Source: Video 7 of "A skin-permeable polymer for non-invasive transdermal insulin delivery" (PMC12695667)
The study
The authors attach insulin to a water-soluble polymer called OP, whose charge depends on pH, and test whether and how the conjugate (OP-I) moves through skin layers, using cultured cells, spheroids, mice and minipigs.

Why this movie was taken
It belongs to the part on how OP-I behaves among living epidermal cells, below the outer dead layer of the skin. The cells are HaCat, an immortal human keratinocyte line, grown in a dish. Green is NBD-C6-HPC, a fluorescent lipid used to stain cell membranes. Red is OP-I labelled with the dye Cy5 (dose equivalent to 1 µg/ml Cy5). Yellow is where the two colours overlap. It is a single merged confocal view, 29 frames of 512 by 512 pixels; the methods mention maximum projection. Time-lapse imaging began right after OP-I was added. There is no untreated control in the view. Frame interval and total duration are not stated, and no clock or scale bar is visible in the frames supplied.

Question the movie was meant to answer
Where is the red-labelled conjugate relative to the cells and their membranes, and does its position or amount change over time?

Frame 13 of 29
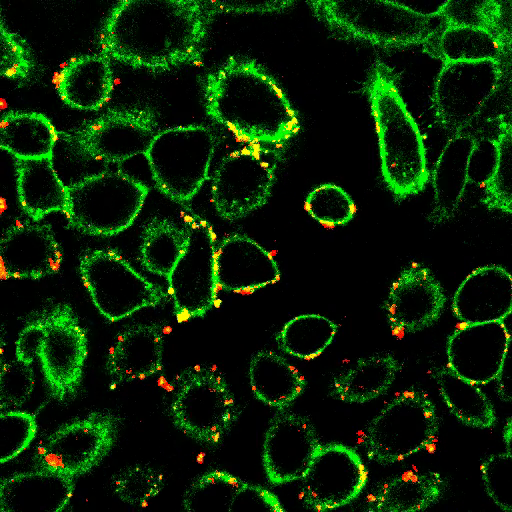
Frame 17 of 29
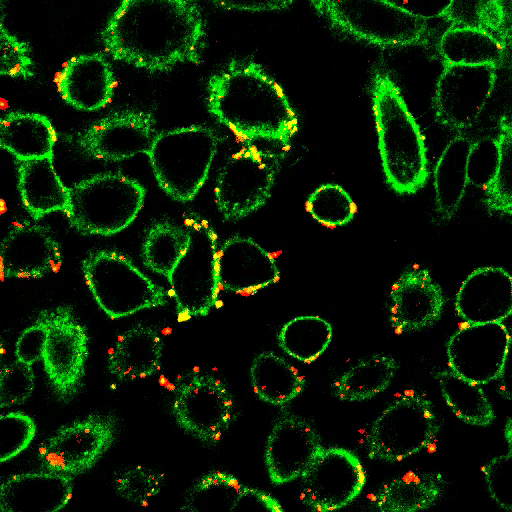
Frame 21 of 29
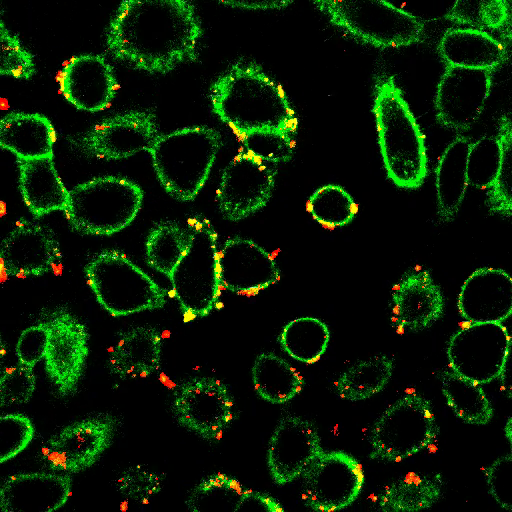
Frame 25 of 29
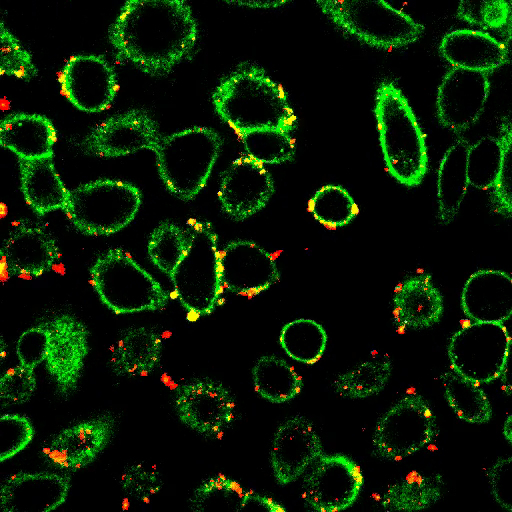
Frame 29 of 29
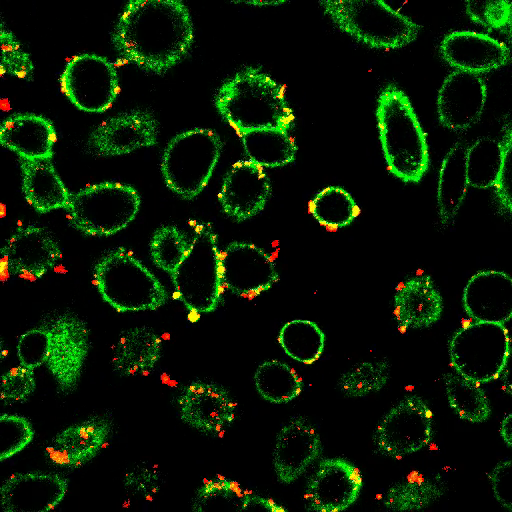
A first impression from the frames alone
Inner OP-I cluster grows in one cell, while a similarly lipid-filled cell stays almost empty. Frames: OP-I specks appear in the inner part of the lower-left granular cell and grow into a cluster by frame 29. The hazy cell above it also changes from a lipid ring to a filled profile by about frame 21, yet shows almost no OP-I over its centre. If both filled profiles are upper membrane entering the section, the section alone does not supply OP-I; the cells must differ in surface binding or uptake. Inference: candidates are endocytosis in one cell, a pre-existing clump spreading from its rim, or OP-I sitting unevenly on upper membranes. This cell already carried a large deposit at one end in frame 1.

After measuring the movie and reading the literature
Growing inner clump is probably cell's upper surface
Red insulin-polymer specks do build up over the middle of one skin cell, but the image slice appears to be moving up through dome-shaped cells, so the specks probably sit on the cell's upper surface, which holds more material on some cells than on others.

No z-stack, surface quench or inhibitor exists for this view, so whether the red lies inside or on top of the cell cannot be seen directly.

The observation itself is right. In the lower-left cell, inner red goes from 0 pixels (frames 1-7) to 124 (frame 29), beside a deposit present from the start. The hazy neighbour ends with 9 red pixels in a matched core against 95.

The setting changes the reading. Of 29 core positions, 11 gain lipid and 6 lose it, as expected if the slice rises: tops of some cells enter while bottoms of others leave. Twelve change little, so this is not uniform. Four of four kymographs show lipid closing as an arch, and the target's deposit follows its arch. Lateral drift is negligible. Focus drift is the likelier cause; cell shape change is not excluded, since of four dots followed outside a receding ring two vanish but two remain.

If aggregates sit on the upper membrane, red should come with or after lipid. By half-rise timing it comes after in 14 of 16 scorable inner spots, including both in the target and both in the hazy cell. Evidence against: it comes first in 2 of 16; in 4 of 7 cells nearby lipid had not reached its late level when red arrived; and at frame 21, 24 of 86 red core pixels in the target lay in a lipid-free hole. Axial blur of saturated clumps could explain this but was not tested.

The reader's narrower logic survives: section shift does not supply OP-I by itself, and cells differ in load. But the target is mid-range among ten filling cells and the hazy cell is the low outlier. Its tip closes late, so it was not matched at frame 21. Its rim was poor from the start, which suggests uneven surface load; across ten cells that link is weak (rho 0.54, p=0.11), and cell I breaks it.

The paper uses the movie for 'hopping' and says OP-I stays on membranes. It reports neither this cell nor a rising slice. In peer review the authors drew a dome cut at two heights to explain thick membranes, the same geometry proposed here, without applying it to time. Related amine-oxide micelles enter cancer cells (PMC9036005), so uptake is plausible but not shown.

Verdict: real pixels, most likely a section effect acting on uneven surface deposits (about 75%). It is a caution about this movie, not new biology.

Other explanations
1. Uptake into the target cell, about 12%. For: specks in the dark core f16-23; 24 of 86 core red px in the lipid-free hole at f21, and red-first cases in other cells; related polymer micelles are internalised within 30-60 min. Against: 2 of 2 scorable target spots follow lipid; inner red in other filling cells too. The paper says membrane-only to 24 h, but its line scans are not of this movie. Cannot be excluded.
2. Old deposit spreading along the rim or surface, about 5%. Against: a gap of about 34-38 px, and the deposit grows rather than shrinks up to f21.
3. New aggregates landing during the movie, about 8% as the main cause, plausible as a minor one. For: red debris drifts past from f8 to f16; one speck at (446,104) jumps from 0 to 195 at f27 after its local lipid has nearly gone. Against: the main inner cluster brightens gradually over about 15 frames.
Separate question, what moves: cells changing shape at a fixed plane rather than focus drift, about 25%, not separable without z data. Against: lower membranes leave (6 of 29 cores) while upper ones enter; 2 of 4 followed dots outside a receding ring stay put and vanish by f25. For: 1 of those 4 persists bright and 1 dims but remains to f29; 26 of 147 frame-1 red objects are still red in place at f29; treated cells in Extended Data Fig. 8a look more separated than PBS cells.

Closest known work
Nearest: PMC12695667 (source, opened). Same movie; reports membrane-only OP-I and hopping, and in its review file explains membrane thickness by cutting height. Not reported: the rising section in Video 7, or that inner red tracks it. PMC9036005 (opened): poly(tertiary amine-oxide) micelles enter MCF-7/ADR cells within 30-60 min by macropinocytosis. Same polymer family; differs in micelles, cancer cells and a real uptake assay. PMC12301002 (opened, review): weak phospholipid binding and transcytosis; no keratinocyte time-lapse. PMC3033333 and PMC5943362 (seen only as search openings): particle-internalisation microscopy and focus control. New here is only a caution about this movie.

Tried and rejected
Lateral drift and spliced frames: rejected, a check. Target as unique: rejected, mid-range of 10, a check. Hazy cell as height-matched control at f21: rejected for its tip, checks. Rim load as predictor of cap load: weak, p=0.11, a check. Low-threshold lipid timing: biased toward 'red after', replaced by half-rise timing; neighbour-level test disagrees in 4 of 7 cells, a check. Frame interval from Fig. 5d: uneven, dropped, checks. Video 6 as repeat: not comparable, checks. My first draft said every cell behaves like a dome: withdrawn, 12 of 29 cores changed little.

